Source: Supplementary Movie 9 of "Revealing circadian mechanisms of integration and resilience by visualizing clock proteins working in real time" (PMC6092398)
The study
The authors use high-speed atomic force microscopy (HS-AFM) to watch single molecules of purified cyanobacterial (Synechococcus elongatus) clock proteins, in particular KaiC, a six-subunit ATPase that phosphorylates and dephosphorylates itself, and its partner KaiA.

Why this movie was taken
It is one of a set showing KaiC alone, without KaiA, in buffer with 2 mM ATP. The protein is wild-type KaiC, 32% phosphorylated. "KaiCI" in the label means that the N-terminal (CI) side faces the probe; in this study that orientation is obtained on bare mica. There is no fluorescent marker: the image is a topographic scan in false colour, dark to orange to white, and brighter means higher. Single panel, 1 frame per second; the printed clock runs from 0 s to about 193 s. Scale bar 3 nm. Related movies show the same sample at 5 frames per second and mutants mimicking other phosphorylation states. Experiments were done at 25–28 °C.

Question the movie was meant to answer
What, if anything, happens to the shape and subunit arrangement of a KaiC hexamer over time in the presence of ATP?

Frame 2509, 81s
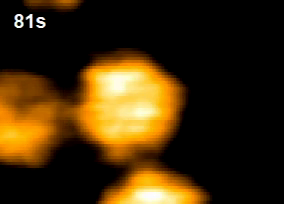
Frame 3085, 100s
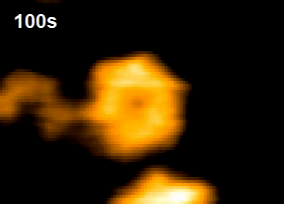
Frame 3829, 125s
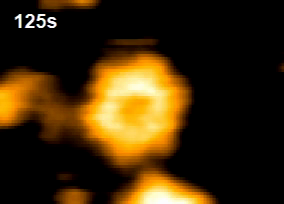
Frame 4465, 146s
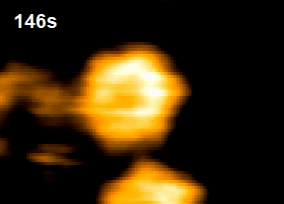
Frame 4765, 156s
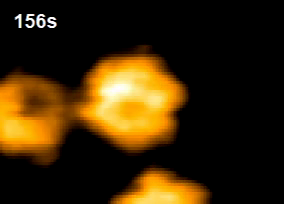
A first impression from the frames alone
One side of a neighbouring KaiC ring is lost and later refilled, within one recording. Seen: the side toward the third particle, the tallest part of this ring at 87 s, is ragged at 92 s and absent at 98 s. The rest stays an open arc until about 154 s, then the gap is filled at 156 s around a central dip and stays filled at 159 s and later. Known: KaiC hexamers exchange subunits in bulk over hours, and nucleotide stabilises the interfaces. Inference: this could be a rare single-molecule view of partial disassembly and re-docking, perhaps probe-assisted, since poor scans accompany the break. Neither subunit number nor the source of the returning protein is resolved.

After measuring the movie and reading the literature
Clock-protein ring loses a part, then regains it
In one atomic force movie of a cyanobacterial clock protein, the tall side of a single neighbouring ring disappears, stays missing for 63 consecutive one-second images while loose material often appears close by, and is then restored within one image to nearly the same outline; the cause is not known.

What cannot be tested comes first: without raw heights, retrace lines, the uncropped field or repeats, neither the cause nor the number of subunits can be settled. This is one event in one ring, in one of six movies looked at.

KaiC is a ring of six subunits, and bulk biochemistry says rings trade subunits over hours. The movie was made to ask whether a ring changes shape in ATP; the paper answers that it does not. A neighbour at the left edge does something the paper does not describe.

For about 87 s it is a closed annulus, tallest on its lower side. At 88-92 s that side is dim and ragged; at 93 s it is gone. Its signal falls from 133±22 to 4±7 and stays at or below 40 in 63 of 63 frames. At 156 s it is back at 142, within one frame. The remaining arc and the central ring stay nearly level, and the outline before and after overlaps by 0.96. Drift, rescaling or isolated bad frames do not suffice to explain this. The first reader's observation is right.

Below the ring, small mobile blobs appear in 27 of 63 gap frames but 2 of 113 others, with control areas nearly empty. The last run, 147-153 s, precedes the refill. This suggests, without showing, that released material lingered. Against identity, separate blobs are smaller than the lost area, and 36 gap frames have none. The refilled side is also somewhat higher than before.

The cause is untested. Frames 90, 93 and 155 s are among the most disturbed tenth, but 118 and 132-133 s are as bad with no change. Fourteen of the 20 jumpiest frames lie in the gap, which could be cause or consequence. HS-AFM can break streptavidin-biotin, and a KaiC-AA neighbour was disrupted during streaky scanning. Spontaneous shuffling at 0.05-0.9 per hour would rarely be caught in 193 s (my arithmetic). I favour detachment and re-docking (about 55%), probably probe-assisted (about 40%).

Two adjacent particles mimicking a ring remain possible (about 30%), because the two sides differ two- to three-fold in height index and the frame cuts the ring. Five sibling movies, sampled only, show no repeat and are mostly cropped to one hexamer.

The paper neither reports nor plots the event; Supplementary Fig. 2 stops at 60 s and crops the neighbour away. The nearest KaiC result infers two-oligomer splitting from bulk data; the nearest recording is of proteasome alpha7 double rings. My searches found no image of one KaiC ring opening and closing.

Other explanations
1. Two separate particles that look like one ring; the lower was knocked away and it, or another, returned. About 30%. For: the lower side is two to three times the upper in index (136-157 versus 45-69 by angle); the refilled part is higher than before; the frame cuts the ring. Against: a closed annulus with a central dip, about 9 nm long (90 px at about 0.1 nm/px), regained in outline. Not separable here.

2. Spontaneous subunit-group release after ATP hydrolysis (included above). About 8%. For: a preprint infers KaiC-CI hexamers splitting into two oligomers. Against: quoted rates of about 0.05-0.9 per hour imply about 0.3-5% per hexamer in 193 s (my arithmetic), and the sample is only 32% phosphorylated, while the non-phosphorylated mimic KaiC-AA showed no exchange in that study.

3. Imaging artefact (threshold, feedback, tip change, drift, splice). About 8%. For: jumpy frames cluster in the gap, 14 of the top 20; retrace is unavailable. Against: 63 of 63 frames agree while arc and centre stay level; registration offsets up to 9 px cannot remove a region 49 px high.

4. Lower half flattened or tilted below the display floor, never detached. About 7%. Against: no compensating rise or shift of the arc; does not explain the blobs.

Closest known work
Nearest opened for KaiC: PMC11957059 (passages). Chromatography plus modelling infers that KaiC-CI hexamers stochastically split into two oligomers after ATP hydrolysis; wild-type CI shuffles at 0.091 per h. Same: a hexamer parting into two pieces. Differs: bulk, inferred, hours, mainly the CI domain; no image of one ring.

Nearest opened for the method: PMC5684232 (passages). HS-AFM shows proteasome alpha7 double rings dissociating into single rings and reassembling, attributed to surface confinement. Same: reversible dissociation in one recording. Differs: whole stacked rings, another protein.

PMC7496922 (passages): HS-AFM scanning drives streptavidin-biotin apart; same caveat, no ring.

PMC5984625 (abstract only): ClpB ring to spiral to half-spirals under HS-AFM; no subunit loss described in the abstract.

PMC1853237 (abstract only): theory of KaiC monomer shuffling.

Left as new: one recording of a KaiC-sized ring losing and regaining a sector, single event, cause and subunit count unknown.

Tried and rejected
Duplicated or spliced frames: one distinct image per second, ordinary differences between them. Global display rescaling: centre and arc stay level. Drift: offsets reach 9 px but the lost region spans 49 px vertically while the arc stays in place. A single tip-sharpness step: pore depth fluctuates throughout (31-79 in 10 s medians), low at 75-94 s and back to earlier values afterwards; a brief tip change near the loss is not excluded. Random debris: control areas nearly empty. Counting subunits: rejected because the ring is cropped, the floor hidden and the colour scale uncalibrated. That the refilled piece is truly taller: undecided, 1.13 against a drift of 0.86.

